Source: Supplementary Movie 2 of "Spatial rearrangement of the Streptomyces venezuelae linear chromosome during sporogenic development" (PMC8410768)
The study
The authors examine how the linear chromosome of the filamentous bacterium Streptomyces venezuelae is organised as multi-genomic hyphae develop into chains of spores, and test the roles of DNA-organising proteins, including the condensin SMC and HupS, an HU-family nucleoid-associated protein.

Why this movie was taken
It is one of four matching time-lapses (wild type, hupS, smc, and hupS smc double mutant). This one shows the hupS deletion mutant (strain TM013), grown in a microfluidic chamber at 30 °C in MYM medium, with spent medium supplied for sporulation. Strains carry HupA-mCherry, which marks nucleoids (DNA), and FtsZ-YPet, which marks the cell-division protein FtsZ and Z-rings. By the names of the fluorophores, red should be HupA-mCherry and green FtsZ-YPet; the text does not state the colours or explain the blue background (possibly the DIC channel). Single panel, widefield fluorescence, one image every 10 min, 41 frames (about 6.7 h); no clock is printed. Scale bar 5 µm.

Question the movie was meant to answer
In hyphae lacking HupS, how are the DNA and FtsZ signals arranged along the hypha, and how, if at all, do they change over time?

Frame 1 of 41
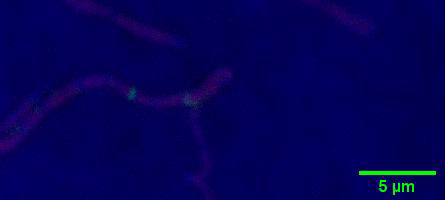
Streptomyces venezuelae grows as long hyphae whose compartments each hold many chromosome copies in shared cytoplasm. Vegetative hyphae extend at their tips, branch, and lay down only occasional FtsZ-dependent cross-walls, which do not split the cells apart. In sporulation, known from other work, a hypha stops extending and FtsZ assembles into a ladder of regularly spaced Z-rings. Meanwhile the chromosomes are segregated by ParA and ParB and compacted by SMC and nucleoid-associated proteins, so that each spore receives one genome. HupS is one of those proteins and is most abundant during sporulation; this strain lacks it, so the movie tests whether DNA still condenses into separate nucleoids between Z-rings.

At present the hyphae look vegetative, or at least not yet committed to septation. HupA-mCherry runs almost unbroken along each hypha, as expected for uncondensed, unsegregated chromosomes, although widefield blur could hide small gaps. FtsZ-YPet is faint, with one compact focus on the central hypha and a more diffuse patch where a thinner filament meets it, either a branch or a crossing hypha. These isolated sites are probably vegetative cross-walls or rings being assembled. No ladder is present, and the free tip beyond the junction may still be growing.

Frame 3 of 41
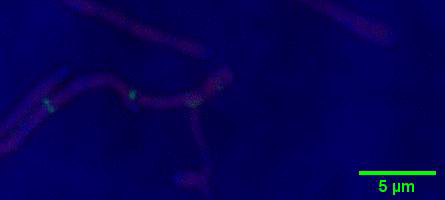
Most hyphae are still growing vegetatively, but the central one has stopped extending. In 20 minutes the two upper hyphae each advanced about 1.5 µm at the tip, roughly 4–5 µm per hour. A side branch on the thin filament lengthened, and another hypha pushed up alongside the central one. Tip growth in Streptomyces is known to be driven by DivIVA-directed wall synthesis. The central tip stayed put, so my suggestion that it might be growing is not supported.

The central hypha also assembled a second FtsZ structure: a faint patch sharpened by this frame into paired FtsZ-YPet spots across its width, as expected for a Z-ring seen edge-on. The earlier focus persists, while FtsZ near the tip is now more diffuse and extends into the apical segment. Two rings several micrometres apart fit vegetative cross-walls better than a sporulation ladder, though arrested growth plus spreading FtsZ could be an early step toward sporulation. HupA-mCherry remains continuous, with no sign of separate nucleoids.

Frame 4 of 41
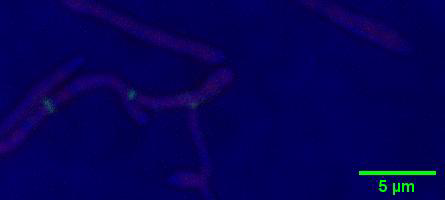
The colony is still investing in vegetative growth, and the central hypha, though stalled at its own tip, is now branching. A slight bulge beside the older FtsZ focus has grown into a side branch about 1 µm long. New branches are known to begin where DivIVA gathers on the lateral wall; the nearby FtsZ site is probably a cross-wall, but one case cannot show that the two are linked. The neighbouring hypha and both upper hyphae advanced roughly 1.1–1.4 µm in these 10 minutes, faster than my earlier 4–5 µm per hour.

HupA-mCherry is weak or missing at several growing ends, including the new branch, so wall extension probably runs ahead of the DNA. Behind the tips, it shows no regular nucleoid separation.

Both FtsZ structures stay in place, as expected for cross-wall sites, while the diffuse FtsZ-YPet near the central tip has faded. That weakens my suggestion that its spread was an early step toward sporulation.

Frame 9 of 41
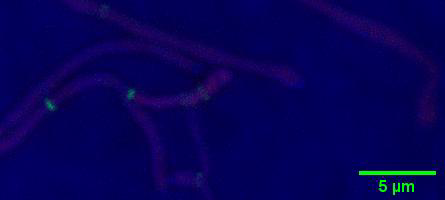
The colony keeps growing vegetatively, adding wall at its tips while the central hypha consolidates its cross-wall sites. Over 50 minutes the upper hypha extended about 5 µm and the central hypha's neighbour about 8 µm. The right-hand hypha bent sharply and then slowed. The new side branch lengthened by about 5 µm without stopping, slowing to roughly half its peak rate as it came alongside the short branch of the thin filament and then passing it.

HupA-mCherry follows into the new branch, so chromosomes are populating it, and it stays continuous without separate nucleoids.

FtsZ-YPet brightened at both central sites, the newer one condensing from a loose patch into a compact band, and both peaked around 30 minutes into the interval. Rings are probably tightening from looser filaments, though constriction itself is not resolved. FtsZ also gathered at the base of the stalled short branch and, latest, on the upper hypha. Near the arrested central tip, patchy FtsZ returned and keeps shifting, so its earlier fading was only a fluctuation; filaments there have not settled into a ring or a ladder.

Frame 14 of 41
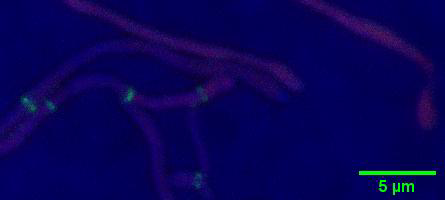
The colony is shifting from extension toward cross-wall formation, though not yet into sporulation. The upper hypha has stopped extending, and HupA-mCherry now reaches its formerly DNA-poor tip, as if chromosomes caught up once wall growth ceased. The right-hand hypha has also stalled, its apical segment swelling beyond the narrow bend. In both stalled hyphae HupA-mCherry rose about 1.5- to 1.8-fold along with diffuse haze in the FtsZ-YPet channel, which could mean more protein or a stressed, more fluorescent cytoplasm. The central hypha's neighbour added about 6 µm and now reaches nearly 4 µm past the stalled central tip.

FtsZ-YPet assembled a ring in the neighbour, beside the second central site: faint speckles gave way within about 10 minutes to paired spots across its width, then brightened. The second central ring dimmed somewhat while the oldest stayed bright. Near the central tip, the shifting FtsZ has now settled into a ring. The upper hypha's patch vanished within 10 minutes, so that assembly was only transient.

The central rings lie about 5 µm apart, far wider than a sporulation ladder. HupA-mCherry remains continuous between them, so chromosomes have not visibly condensed into separate nucleoids.

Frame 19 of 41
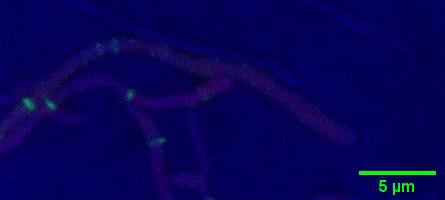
The colony is splitting into failing hyphae and active ones. HupA-mCherry in the upper and right-hand hyphae rose further for about 20 minutes, then was nearly all lost within the next 20–30; pale ghosts remain, while hyphae beside them stay sharp, so lysis is more likely than focus drift or bleaching. Their stall, the right-hand swelling and the brightening may all have been signs of failing wall or turgor control, so my reading of chromosomes catching up in the upper tip is doubtful.

The neighbour still extends, adding about 5 µm. A new branch emerged beside the second central ring, which brightened again, so its dimming was only a fluctuation.

FtsZ-YPet formed faint bands in the neighbour shortly before the lysis. The first, about 3.5 µm ahead of the neighbour's ring, dissolved within about 30 minutes, while two more appeared 2–3 µm tipward and shifted slightly further along. These tentative assemblies could precede sporulation, but no ladder exists. In the first side branch, loose FtsZ shifted along the hypha and condensed into a band, while the ring near the central tip dispersed, so it had not settled. HupA-mCherry in living hyphae remains continuous.

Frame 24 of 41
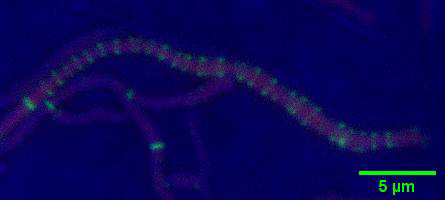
The neighbour hypha has committed to sporulation. Its transient FtsZ bands did precede a ladder: FtsZ-YPet speckles spread within 10 minutes, formed unevenly spaced bands and clumps, then resolved into paired spots across the hypha, roughly 1 µm apart. The basal stretch filled last, reaching the neighbour's persistent ring, probably a cross-wall bounding the sporulating compartment. The tip advanced about 5 µm, mostly in the first 30 minutes, through a narrower, bent end, then nearly stopped, so the first assemblies preceded growth arrest, as in FtsZ-YPet hyphae with HupS [PMC4852455].

The early bands were not anchored. In the basal half they moved tipward in register by about 0.2–0.4 µm per 10 minutes while the basal ring stayed put, and almost stopped as tip growth ceased. Either filaments treadmilled or they were carried with the advancing hyphal contents; the movie cannot say which.

HupA-mCherry nearly doubled there, perhaps from more DNA or more HupA, but remains continuous between rings. Without HupS, FtsZ can evidently organise a ladder before nucleoids visibly separate.

The other hyphae stay vegetative, and one has begun extending behind the chain. In the first side branch, FtsZ collapsed from paired spots into one compact bright band, then dimmed, consistent with constriction of a cross-wall ring. The newest branch grew about 3 µm.

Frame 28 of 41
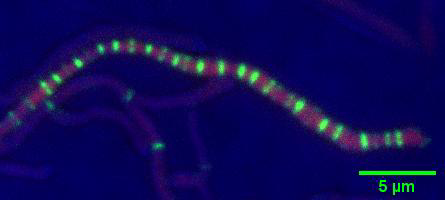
The sporulating hypha is turning its tentative FtsZ ladder into working septation sites. Its tip has essentially stopped, and the rungs no longer drift, so growth arrest now accompanies ring maturation. FtsZ-YPet stayed as faint paired spots for 10–20 minutes, then filled into full-width bars and brightened into compact bands, some now narrower than the hypha. That suggests more FtsZ per ring and early constriction, though glare could mimic narrowing. Rings mature asynchronously: some remain paired, and some weak distal rungs faded or merged into neighbours. The strong rings are thus unevenly spaced, about 0.7–2 µm apart, which would give unequal prespores.

HupA-mCherry has nearly doubled again and is becoming blocky between rings, but bright FtsZ may mask DNA crossing them; separation is not established. One stretch near the tip looks DNA-poor.

Faint FtsZ bands also appeared behind the basal ring, which dimmed, but HupA-mCherry rose strongly ahead of that ring and hardly behind it. That supports my reading of it as the boundary of the sporulating compartment. Elsewhere, hyphae keep extending vegetatively, including one at upper right.

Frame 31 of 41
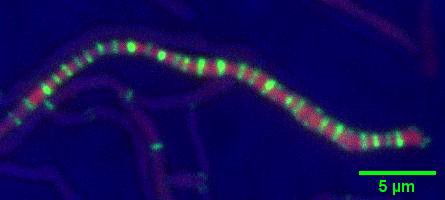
Septation is moving through the sporulating hypha ring by ring, with each site gaining and then losing FtsZ on its own schedule. Mid-hypha, FtsZ-YPet bands that were bright dimmed within 10–20 minutes to faint paired spots, while weak neighbours filled into bars and then compact foci; one focus is already dimming. Probably each ring constricts while new wall forms, then sheds FtsZ, which may be reused nearby. However, the dimmed sites still span the hypha, so some rings may have loosened without closing; septa are not resolved.

This refines my reading of prespore size from strong rings alone: many weak rungs were delayed stages, not lost sites. Counting them, basal spacing is fairly regular at about 0.7–1.1 µm. Distally, though, some rungs did not recover, and neighbouring rings stand up to nearly 2 µm apart.

HupA-mCherry now forms clearer blocks, some still distinct beside dimmed rings, which supports DNA partitioning. The blocks remain broad, filling the intervals rather than compacting visibly, and the subapical stretch remains DNA-poor.

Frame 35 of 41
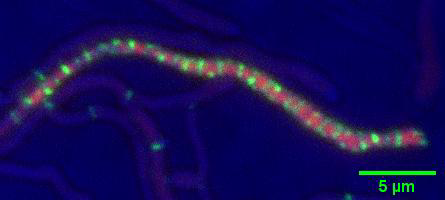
The sporulating hypha is now dismantling its Z-ring ladder while its DNA resolves into nucleoids. Over 40 minutes most strong FtsZ-YPet bands loosened into paired spots, then dimmed to faint rungs and foci at the hyphal edges. A vegetative cross-wall nearby stays bright, so bleaching is not the main cause. Total FtsZ-YPet along the chain has hardly fallen, so FtsZ is probably being released into the cytoplasm rather than destroyed, although some haze may come from the brighter HupA signal. Probably FtsZ leaves as septa finish, but several rungs still span the hypha and no constricted outline is visible, so some rings may have disassembled without closing. A few sites remain bright, so timing is still uneven.

HupA-mCherry now forms a beaded row. Gaps persist where FtsZ is weak, so they are not just masking by bright rings. In the wide distal interval whose middle rung stayed weak, a shallow internal dip in the DNA is filling in instead of deepening. The nucleoids remain broad and unequal, filling most of each interval.

Nearby hyphae still extend, one passing behind the chain by roughly 1.4 µm per 10 minutes. Another at upper right stopped, brightened, then abruptly lost HupA-mCherry, probably by lysis, as two hyphae did earlier.

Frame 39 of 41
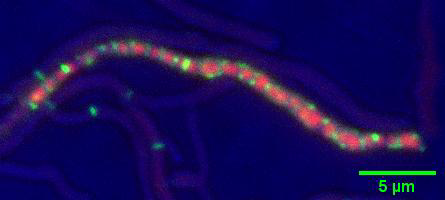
The sporulating hypha has largely finished its FtsZ phase, but its DNA is being divided unequally. Most remaining rungs faded to faint edge foci over 40 minutes. Some foci flared on one side of the hypha, then the other, within 10 minutes, so FtsZ filaments are probably still turning over as rings come apart.

HupA-mCherry is brighter and sharper-edged, with round beads in the basal half and deeper gaps between them, which fits progressive nucleoid condensation despite the missing HupS. Distally, neighbouring blocks have joined into large, elongated ones without a lasting FtsZ rung between them; the largest fills an interval about 2 µm long whose middle rung never matured. This suggests some sites failed to divide, leaving probably multi-genomic prespores. The distal half of the hypha is also wider than the basal half, as it was before partitioning, so the bulky blocks there need not mean swelling. Septa remain unresolved.

Vegetative growth continues: the hypha behind the chain advanced about 5 µm, and a branch emerged beside the bright cross-wall in the first side branch. In the separate branch that began at the second central ring, FtsZ condensed into a compact focus within the last 10 minutes.

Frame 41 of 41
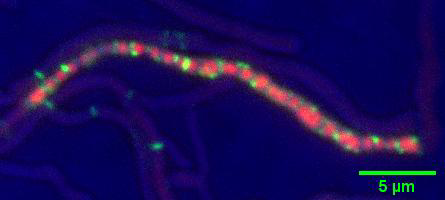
The sporulating hypha is finishing its FtsZ phase with its DNA still unequally divided. Over 20 minutes many residual FtsZ-YPet rungs faded, including those on the basal bend and at the chain's base, while a few foci persisted or flared anew. HupA-mCherry looks cleaner: small beads stand between large, elongated distal blocks, and the basal bend remains DNA-poor. The largest blocks occupy the intervals where rings stood nearly 2 µm apart, which supports failed or skipped division there, though touching nucleoids could blur together. Without HupS, then, FtsZ builds and dismantles a ladder and DNA still partitions, but into broad, uneven nucleoids. In other work, loss of HupS enlarges the nucleoid in spores [PMC11229371], so the breadth at least is as expected; this hypha alone cannot show that HupS loss caused the unevenness. Completed septa and separate spores are not seen.

Around the chain, a later-arriving hypha above it grew about 1.4 µm and the branch beside the bright cross-wall lengthened. The FtsZ focus in the branch from the second central ring dimmed by half within 10 minutes, consistent with ring closure or disassembly. Faint FtsZ bands newly appeared in the hypha behind the chain, probably tentative assemblies like those that preceded the first ladder, but one frame cannot establish commitment.

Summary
Streptomyces hyphae grow at their tips as multi-genomic compartments. In sporulation, FtsZ assembles a ladder of rings while the chromosomes are partitioned. For about the first 2.5 h these HupS-lacking hyphae extended and branched, with a few isolated FtsZ sites, probably cross-walls, and continuous HupA-mCherry. Two stalled hyphae brightened, then lost their HupA signal between about 2 h 30 min and 3 h, probably by lysis; a third did the same at about 5 h 20 min. One hypha, still growing, made FtsZ bands that dissolved or drifted tipward, then locked in place as its tip stopped. By 3 h 50 min it held a ladder of paired spots roughly 1 µm apart. By 4 h 30 min the rungs were filling into bright bands, each on its own schedule. HupA blocks became clear at about 5 h and a beaded row by 5 h 40 min, while most rungs dimmed. At 6 h 40 min nucleoids were distinct but unequal, with residual FtsZ foci. Neighbouring hyphae stayed vegetative. Completed septa and separated spores were not seen.

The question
This movie answers the descriptive question clearly for one sporulating hypha. HupA-mCherry begins continuous, with isolated FtsZ sites (frames 1 and 9). FtsZ then forms a ladder along DNA that is still unsegmented (frame 24). Its bands brighten and dim asynchronously while HupA becomes blocky between them (frame 31). Finally FtsZ shrinks to scattered foci beside a row of broad, uneven nucleoids, the largest where rings stood nearly 2 µm apart (frame 41). DNA partitioning therefore does not strictly require HupS. In the matching wild-type movie, the ladder also precedes visible nucleoid separation, but the nucleoids end up cleaner and more even: HupA between neighbours falls to about 50% of the peaks, against about 65% here, and their spacing varies by about 12%, against about 30%. That fits a role for HupS in compaction, and loss of HupS is known to enlarge spore nucleoids [PMC11229371]. It is still one hypha per strain, without matched exposure or display. Widefield blur may merge close nucleoids, and brighter HupA could mean more HupA rather than denser DNA.

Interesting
First, FtsZ at the oldest central site stayed in place from frame 1 to frame 41, fluctuating, whereas most ladder rungs dimmed within about 2–3 h, close to the lifetimes of roughly 1.5–2 h reported for sporulation rings in strains with HupS [PMC4852455, PMC8748795]. Vegetative cross-walls may retain or renew FtsZ, while sporulation rings are dismantled. Persistence is well supported, the reason is not. FRAP of FtsZ-YPet with a cell-wall or membrane dye would test it.

Second, early FtsZ bands drifted tipward together, by about 0.2–0.4 µm per 10 minutes, and stopped when tip growth did. The ladder may therefore be positioned only once the hyphal contents stop moving, or when something anchors the filaments. Shifting tentative bands also precede the wild-type ladder, so they are not peculiar to this mutant. Faster imaging of FtsZ with a fixed wall label would separate treadmilling from transport, and tracking SepF or the dynamins could test what anchors rings.

Third, all three hyphae that lost HupA-mCherry had first stopped growing and brightened, so brightening with arrest may warn of lysis. The first tentative FtsZ bands appeared before the earliest loss, so lysis did not start them, though released nutrients or signals could still have influenced the ladder. Propidium iodide staining and lysis counts across chambers, including wild type, would help.

